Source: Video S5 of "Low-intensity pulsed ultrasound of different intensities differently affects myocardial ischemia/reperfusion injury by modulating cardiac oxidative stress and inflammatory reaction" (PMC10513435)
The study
The authors apply low-intensity pulsed ultrasound (LIPUS) at 0.1, 0.5 or 2.5 W/cm² to rat hearts after ischemia/reperfusion and to cultured human pluripotent stem cell-derived cardiomyocytes (hPSC-CMs) after simulated ischemia/reperfusion (SI/R), and measure injury, cell death, inflammation and oxidative stress.

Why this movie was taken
It shows the SI/R-sham group, the no-ultrasound reference for the SI/R cultures. The hPSC-CMs spent 3 h in low-glucose, serum-free medium at 1-2% O2, then returned to regular medium at 20-21% O2. They then had the sham LIPUS procedure, with no ultrasound delivered. Single panel, grayscale transmitted-light microscopy of live cells, with no stain or fluorescent marker described. Scale bar 100 µm. Frame interval, playback speed and time of filming after SI/R are not stated.

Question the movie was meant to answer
What contractile activity, if any, do these cells show after SI/R without ultrasound, and is it coordinated across the field?

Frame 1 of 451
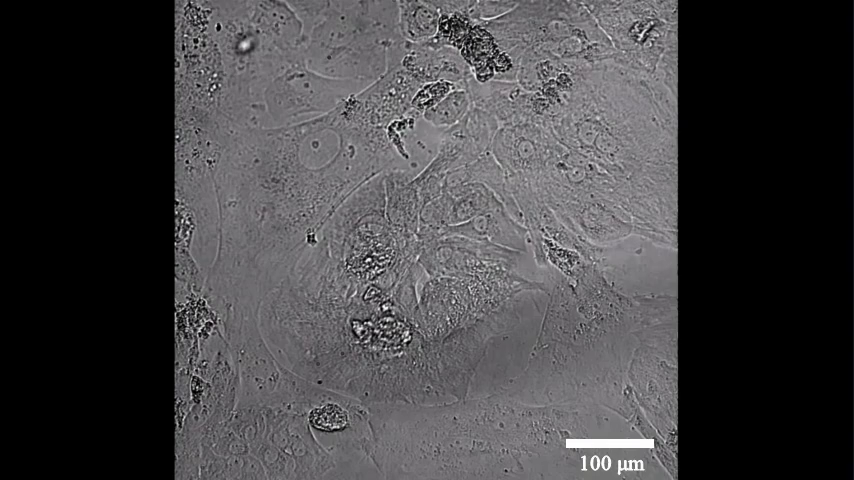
These human stem cell-derived cardiomyocytes form a thin, spread sheet attached to the dish. hPSC-CMs typically beat without a nerve or pacemaker: spontaneous depolarisation opens L-type calcium channels, calcium release from the sarcoplasmic reticulum activates the sarcomeres, and gap junctions carry the impulse from cell to cell. Beating therefore tests excitability, calcium cycling, ATP supply and coupling together. Low oxygen and glucose deplete ATP and disturb sodium and calcium balance; reoxygenation can add oxidative stress and calcium overload. Without ultrasound, this culture shows what contractile function remains after that insult: none, isolated twitching, or a beat shared across the field.

Many cells are still flat and attached, with smooth oval nuclei, clear nucleoli and intact-looking borders, so much of the layer has kept its structure. Fine fibrous texture in some cells may be myofibrils, but sarcomeres are not resolved, and some very broad, thin cells could be non-myocytes. The sheet is uneven: smooth areas that may be gaps or very thin cytoplasm interrupt it, and dense, granular clumps sit among the cells, probably dead or dying cells and their debris. Those clumps cannot be pinned on SI/R without a pre-injury view. One still frame cannot show whether any cell is beating; that needs repeated, reversible displacement in later frames.

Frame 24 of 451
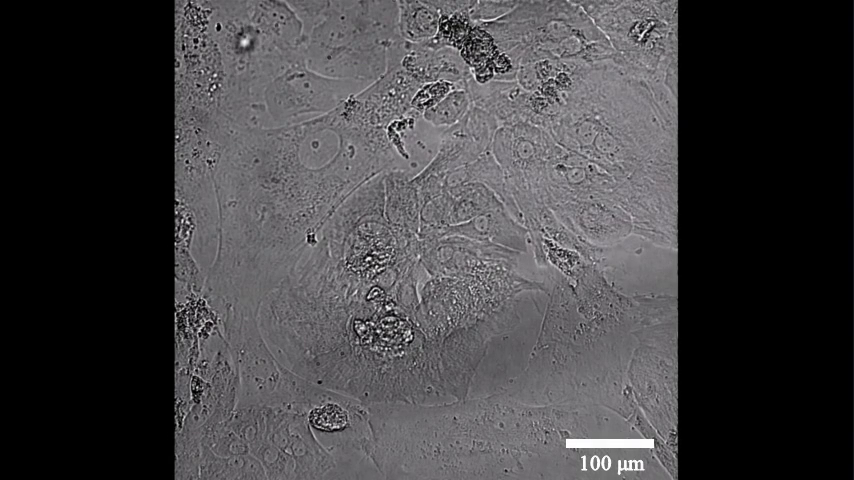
Part of this sheet is very probably still contractile after SI/R: the cells in the middle of the field change position abruptly between about frames 6 and 10. The granular clump and the small fragment beside it ride about 2-3 µm sideways, and in the same few frames the cells of the broad spread group at the side reshape, carrying their dark granules and overlying debris more than 1 µm. The large upper clump shifts too, by nearly 1 µm, so the moving region reaches the upper sheet. The rounded body near the lower edge and the cells on the opposite side of the field stay put, so local force, not stage drift, explains the movement.

The cells then hold the new position through frame 24, with no return yet. This could be the onset of a contraction or relaxation from one already under way; a reversal would show which fits. The clump is probably carried passively by living cells beneath it. Near-simultaneous movement across the region may reflect electrical coupling, but one cell group pulling on its neighbours would look similar.

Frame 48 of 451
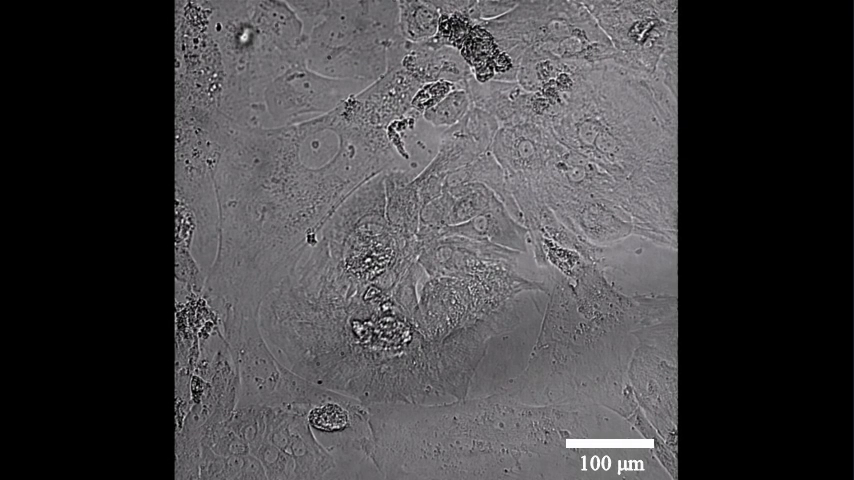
Living cardiomyocytes in this sheet are beating. They make one complete, brief beat at about frames 25-31, rest without movement for some 15 frames, and contract again at frame 48. Each time the side group's granules and debris shift by 1.5-2 µm, and the central clump and fragment move with them; at frame 48 the fragment is carried nearly 3 µm. Because the cells spend most of the time in one position and leave it only briefly, the held position is rest, and the earlier shift at frames 6-10 was relaxation.

These cells can therefore still, after SI/R, release enough calcium to engage their sarcomeres, and clear it well enough to relax and rest between beats. The two onsets lie about 21 frames apart. The side group, upper cells and centre all move within the same frame or two, which supports coupling without separating electrical spread from mechanical pull. The lower rounded body and the cells around it do not move, so the activity is regional; those cells may be non-myocytes, uncoupled or injured.

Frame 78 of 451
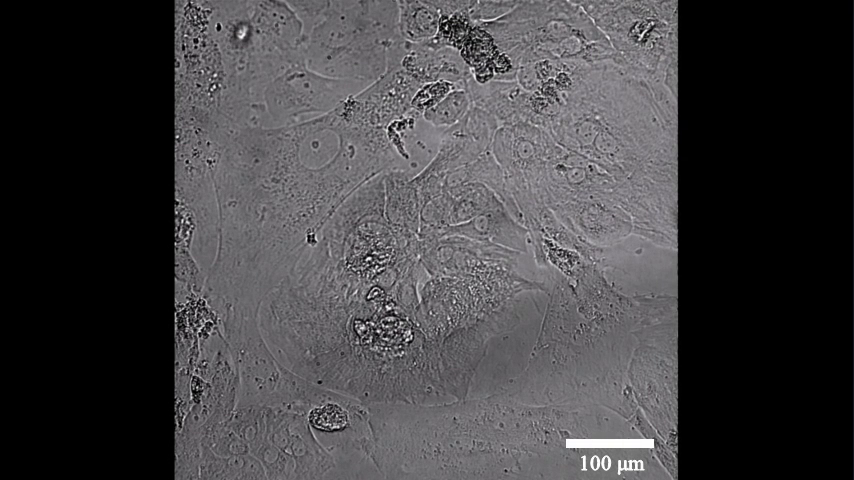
The moving cells finish one beat and make another. They relax from the frame-48 contraction by about frame 55, rest for roughly 15 frames, then contract at frame 70 and are back at rest by about frame 76. Onsets now fall 21 and 22 frames apart, so the rhythm looks fast relative to the rest period and steady.

The two groups act in sequence within each beat. At frame 52 the side group has mostly returned while the centre is still fully displaced. In the next beat the side group is at its peak by frame 72, when the clump is drawn toward the upper sheet; by frame 73, as the side group starts to relax, the clump swings the other way. A simple tug from the side cells would not easily carry the centre past its resting place in the opposite direction, so the centre probably contracts too, a frame or two later.

Prompt relaxation suggests these cells can still lower cytosolic calcium, probably by SERCA uptake and sodium-calcium exchange, and have enough ATP for myosin to detach. That argues against lasting contracture here, but says nothing about force.

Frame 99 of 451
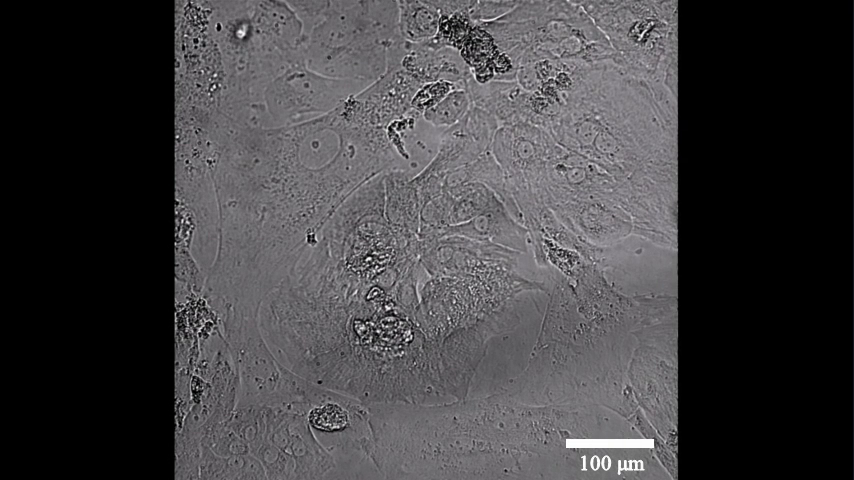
The beating cells contract again at frame 93, after about 15 frames of rest, and are back at their resting positions by frame 99. The onset comes 23 frames after the last, so three successive spacings of 21-23 frames describe a regular beat. The central fragment is carried about 3 µm, its largest excursion so far, while the side group's granules move less than 1 µm.

That contrast need not mean a weaker side contraction: the frames catch each beat at only a few stages, and this one shows the centre displaced when the side group has probably begun to relax, as at frame 52.

A regular interval implies that a pacemaking cell drifts to threshold at a steady pace, probably through funny current and calcium release driving sodium-calcium exchange, and that each impulse reaches this region. The cells show no creeping shortening or local twitching between beats, so resting tension looks stable, although weak calcium waves could go unseen without a calcium dye.

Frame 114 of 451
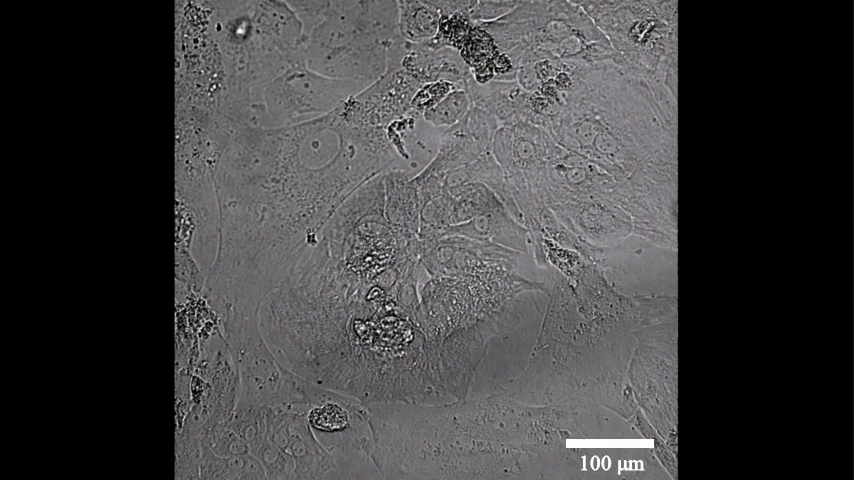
The beating cells rest throughout this interval, which is an ordinary pause between beats. The central clump, its fragment and the side group's nuclei keep their places from frame 100 to 114. About 15 frames have passed since relaxation, the same as the rests before the contractions at frames 48, 70 and 93, so the silence says nothing about failing excitability.

A rhythm of about 22 frames puts the next contraction close to the end of this interval. Both groups stay silent together and return to the same resting shape after every beat, which fits a shared trigger and argues against contracture, since incompletely relaxed cells would settle progressively shorter. The steadiness also suggests that the pacemaking cells recover fully during each pause.

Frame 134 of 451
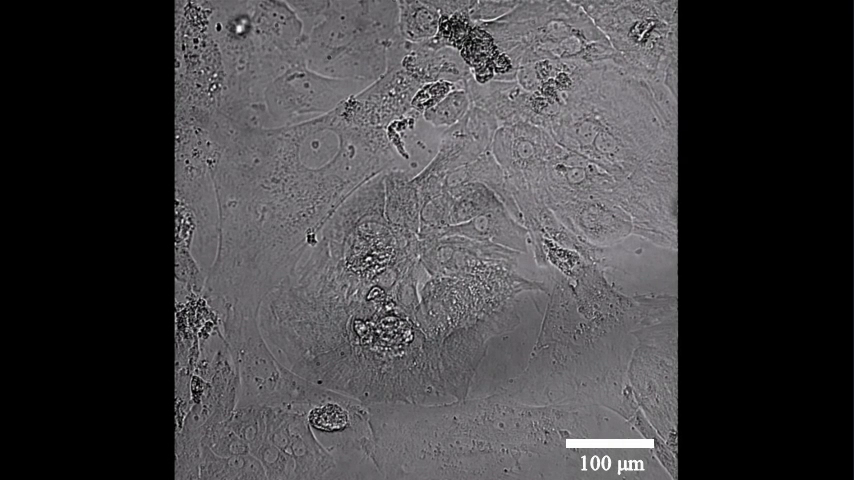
The beating cells contract on schedule at frame 115, recover by about frame 121, and then rest through frame 134. The onset follows the last by 22 frames, so the rhythm holds. The side group moves about 1.6 µm and the central fragment about 1.8 µm within the same few frames, while the upper clump shifts by about 1 µm and the rounded body near the lower edge stays still.

The centre's movement unfolds in stages: the clump is first drawn toward the upper sheet as the side group shortens, then shifts away as the side group relaxes. It travels less than at frame 93, but the two beats were caught at different stages, so this is not good evidence that the centre contracted more weakly.

No group twitches alone and no extra beat appears in the pause. Impulses therefore seem to arrive one at a time and to reach the whole moving region, with calcium cleared well before the next.

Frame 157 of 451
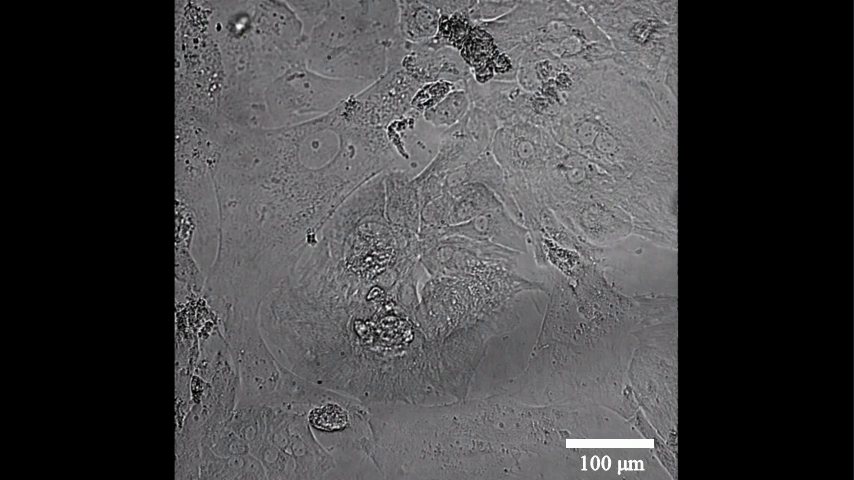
The cardiomyocytes complete another beat and start the next. They contract at about frames 136-138, return to rest by about frame 145, and hold still until frame 157, when the side group's granules and overlying debris begin to shift again. Onsets remain 21-23 frames apart.

In the first of these beats the central fragment is displaced about 2 µm while the side group has moved only about half a micrometre, which fits a moment when the side cells have largely relaxed and the centre has not. At frame 157 the order is the other way round: the first slight movement is in the side group and the central clump, both drawn the same way, before the main excursion. Together these stages support an impulse or a pull that acts on the side cells first and the centre slightly later. In other hPSC-CM sheets, contraction can begin at several sites and need not follow the order of electrical excitation (PMC7511828), so the lag cannot be read as conduction time.

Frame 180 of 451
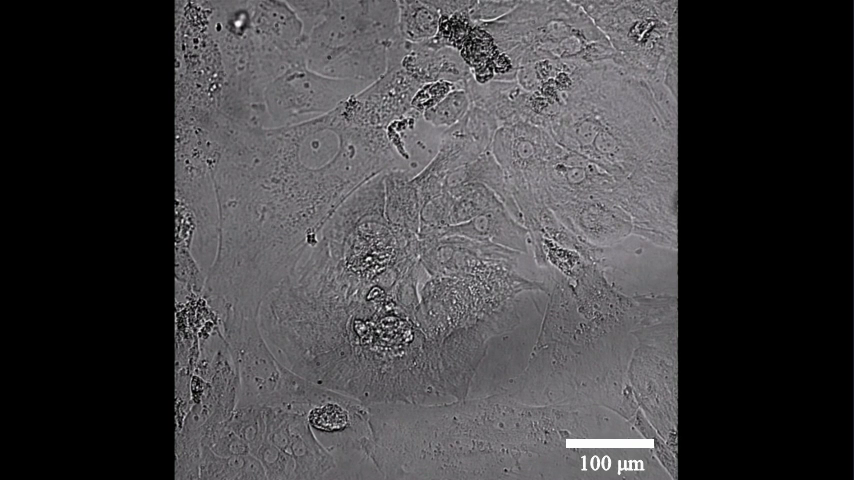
The cardiomyocytes contract fully by frames 159-160, are back at rest by about frame 163, and hold still through frame 180. The side group's granules and debris move about 1.7 µm and recover, so these cells fire, shorten and relax promptly, as in every earlier beat. Contraction to recovery takes about six frames, leaving some 15 frames of rest.

The centre takes part. The fragment is carried about 1.7 µm and the clump about 1.3 µm, with the clump drawn first toward the upper sheet and then sideways by frame 160. The displacement is smaller than at frame 93 but follows the same course, so there is no sign that the impulse failed to enter the centre. The upper cells shift with the side group by nearly 1 µm.

The cells around the lower rounded body still show no beat of their own, and neither does the broad cell with the very large nucleus, so a quiet territory borders the beating one.

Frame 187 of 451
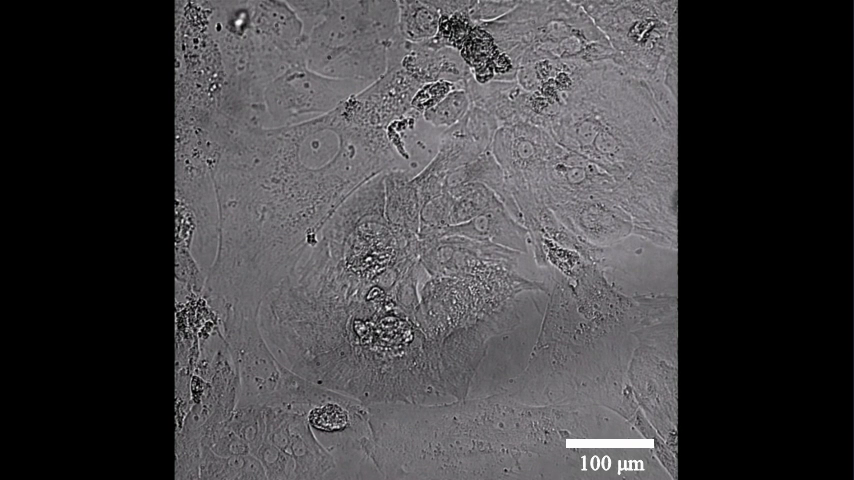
The cardiomyocytes go through a whole beat in this short interval. At frame 181 the side group is already contracted, its granules and overlying debris shifted by about 1.5 µm while the central clump has hardly moved. By frame 183 the side group has almost returned, and the central clump is now displaced by about 1 µm. By frame 187 both are nearly back at rest.

This is the clearest view so far of the order within a beat: the side group shortens and relaxes first, and the centre reaches its peak a couple of frames later. An impulse entering from the side, slower calcium release in the central cells, or elastic transfer of the side group's pull could all give that order. The onset comes about 22 frames after the last, so the lag sits on top of a steady rhythm and is not a missed or blocked impulse.

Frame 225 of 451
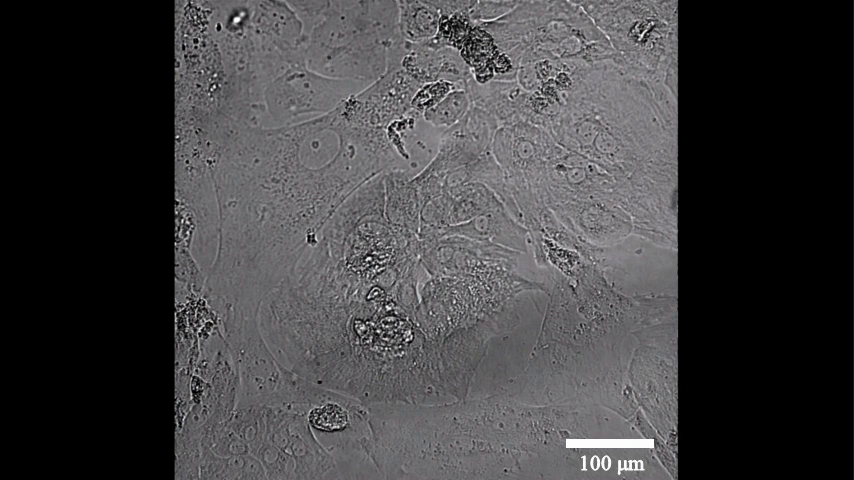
The cardiomyocytes beat once more, at frames 202-207, between two ordinary rests. The onset follows frame 181 by 21 frames. The side group's granules move about 1.6 µm, the upper clump nearly 1 µm and the central fragment just over 1 µm, and all are back in place by about frame 208, then still through frame 225.

The stages repeat those seen before: at frame 202 the central clump is drawn toward the contracting side and upper cells, and by frame 205, as the side group relaxes, the granular cell beside it is still displaced. The reproducible path suggests the same cells are recruited in the same order each time, which fits a fixed pacemaker and route better than a wandering one.

No second beat follows closely on the first, so there is no visible sign of calcium-triggered extra beats, which calcium overload after reoxygenation can cause in other cardiomyocytes.

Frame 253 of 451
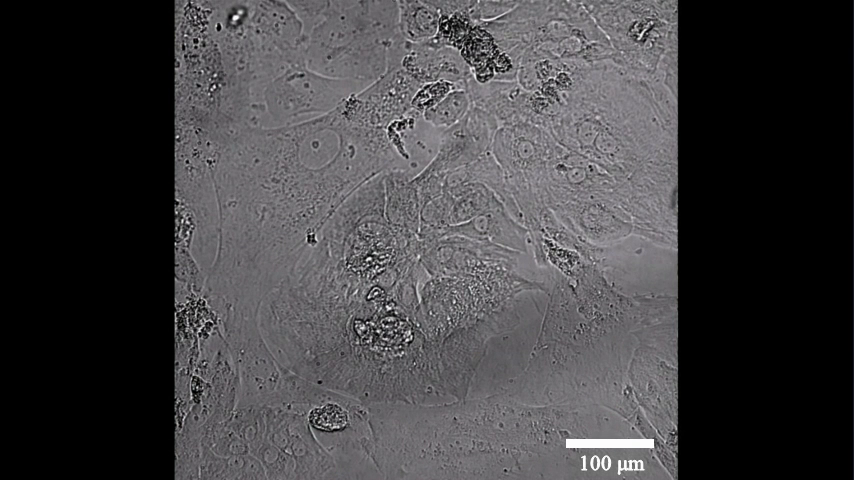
The cardiomyocytes beat twice in this interval, at about frames 226-232 and again from frame 249, with about 15 frames of stillness between. Onsets 23-24 frames apart are within the small variation seen throughout. At frame 253 the second beat is almost over, with the side group close to its resting position.

The first beat again separates the two groups in time. At frame 226 the side group is displaced about 1 µm and the clump barely moves; from frame 228 the side group is nearly relaxed while the clump is displaced by more than 1 µm. In the second beat the clump is first drawn toward the side and upper cells at frames 249-250, then swings away by frame 252.

So the centre's excursion partly opposes the side group's, as expected if the central cells, or cells beyond them, generate their own force. The cells keep returning to their relaxed outlines, so contracture remains unlikely.

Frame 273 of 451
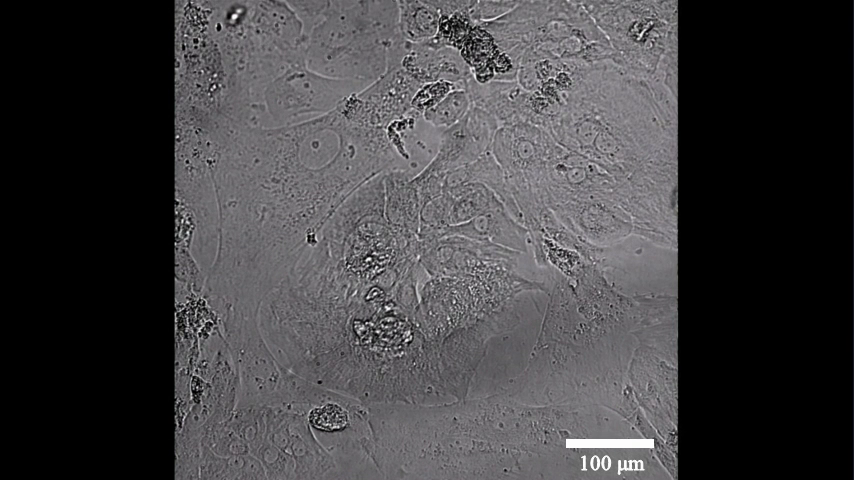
The cardiomyocytes settle after their last beat, rest through frame 270, and contract again at frame 271, 22 frames after the previous onset. At frame 271 the side group's granules and overlying debris are displaced by about 1.3 µm. By frame 273 they have nearly recovered, while the central clump and fragment are now displaced by about 0.7-0.8 µm and have yet to return.

The side-first, centre-later order therefore repeats. The central movement is smaller than early in the movie, when the fragment travelled 2-3 µm at frames 48 and 93. That could mean the central cells shorten less or resist less well, or simply that these beats were caught at stages away from the peak; the sparse sampling of each beat leaves this open.

The regular return of the beat shows that these cells stay excitable and that their pacemaking input has not slowed.

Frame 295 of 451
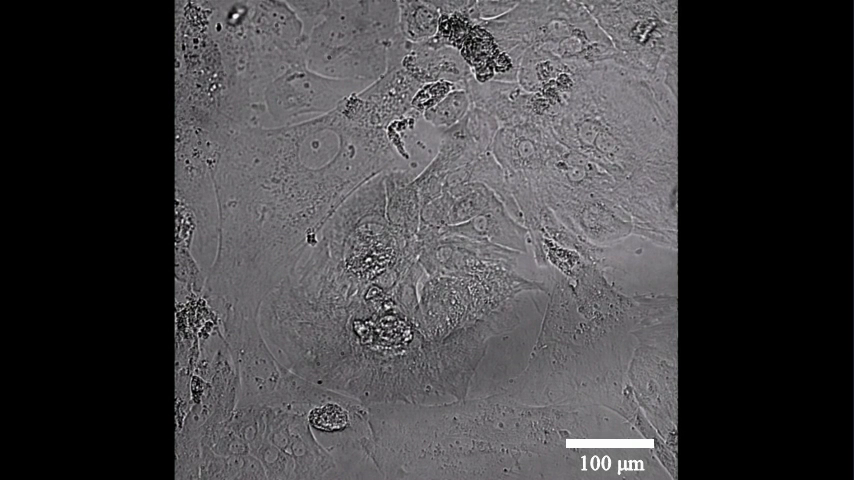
The cardiomyocytes return to rest by about frame 278, stay still for some 15 frames, and are at the peak of a new contraction by frame 295. Movement starts at frame 294, 23-24 frames after the last onset, so the rhythm is unchanged. The side group's granules and overlying debris shift by about 1.7 µm, the border between the paired nuclei softens, and the upper clump moves nearly 1 µm, so the contraction reaches well into the upper sheet.

The centre takes part in the same step: the fragment shifts by more than 1 µm and the clump is drawn toward the upper cells. The lower rounded body stays fixed, so local shortening and thickening fit better than whole-field defocus.

The cells at the lower edge on the side group's flank also shift by about 0.6 µm with this beat, as they have with earlier ones. The beating territory therefore runs along the whole side of the field, although those cells could be moved by their neighbours.

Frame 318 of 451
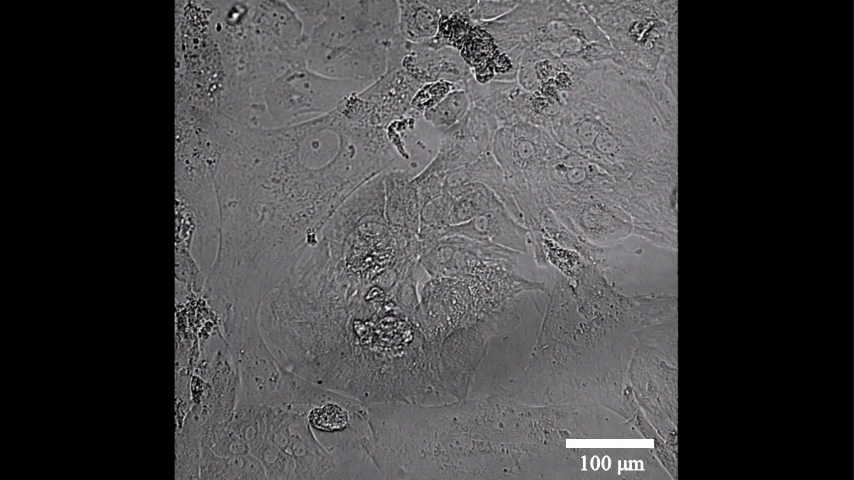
The cardiomyocytes relax promptly, rest, and beat again. The side group's granules and overlying debris are almost back by frame 298 and fully by about frame 301, so recovery from the peak takes about five frames, no slower than earlier. After some 13-15 frames of stillness the cells contract at frame 316, about 22 frames after the previous onset, and at frame 318 they are already relaxing.

The order within the beat is familiar: at frame 297 the central clump is carried away from the upper sheet while the side group begins to recover, and at frame 318 the side group is nearly at rest while the centre remains displaced by about 0.7 µm. Unchanged relaxation speed across many beats suggests that calcium removal and cross-bridge detachment are keeping pace with the rhythm, although force remains unmeasured.

The cells around the rounded body at the lower edge still show no beat.

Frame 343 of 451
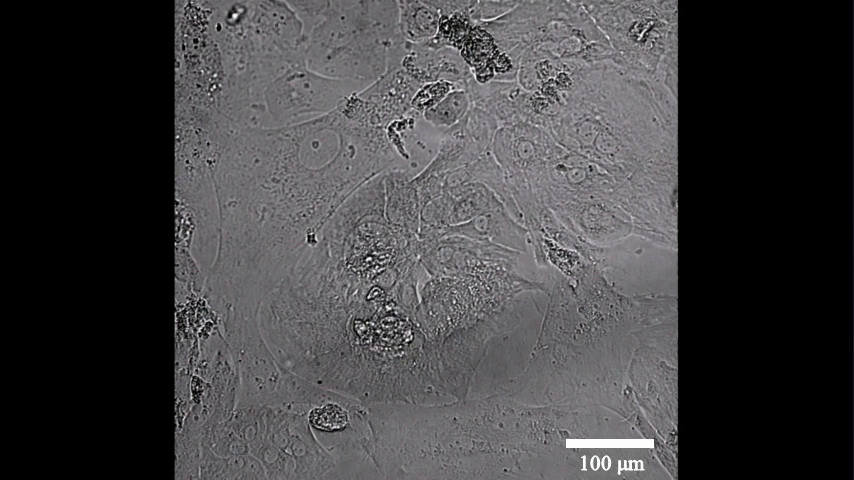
The cardiomyocytes settle by about frame 322, rest, and beat again at frames 339-343, 23 frames after the last onset. At the peak, by frame 340, the side group's granules and debris have moved about 1.7 µm, the upper clump nearly 1 µm and the central fragment about 1.4 µm. By frame 343 nearly everything is back in place, with the cells at the lower flank the last to return.

The slower recovery of that lower flank, still displaced when the side group has relaxed, recurs from beat to beat. Those cells may be excited later, clear calcium more slowly, or simply be stretched passively and recoil late.

The rest between beats shows no local twitching or creeping shortening. With each interval close to 22 frames, excitation appears to come from one steady source, and conduction into this region does not visibly fail.

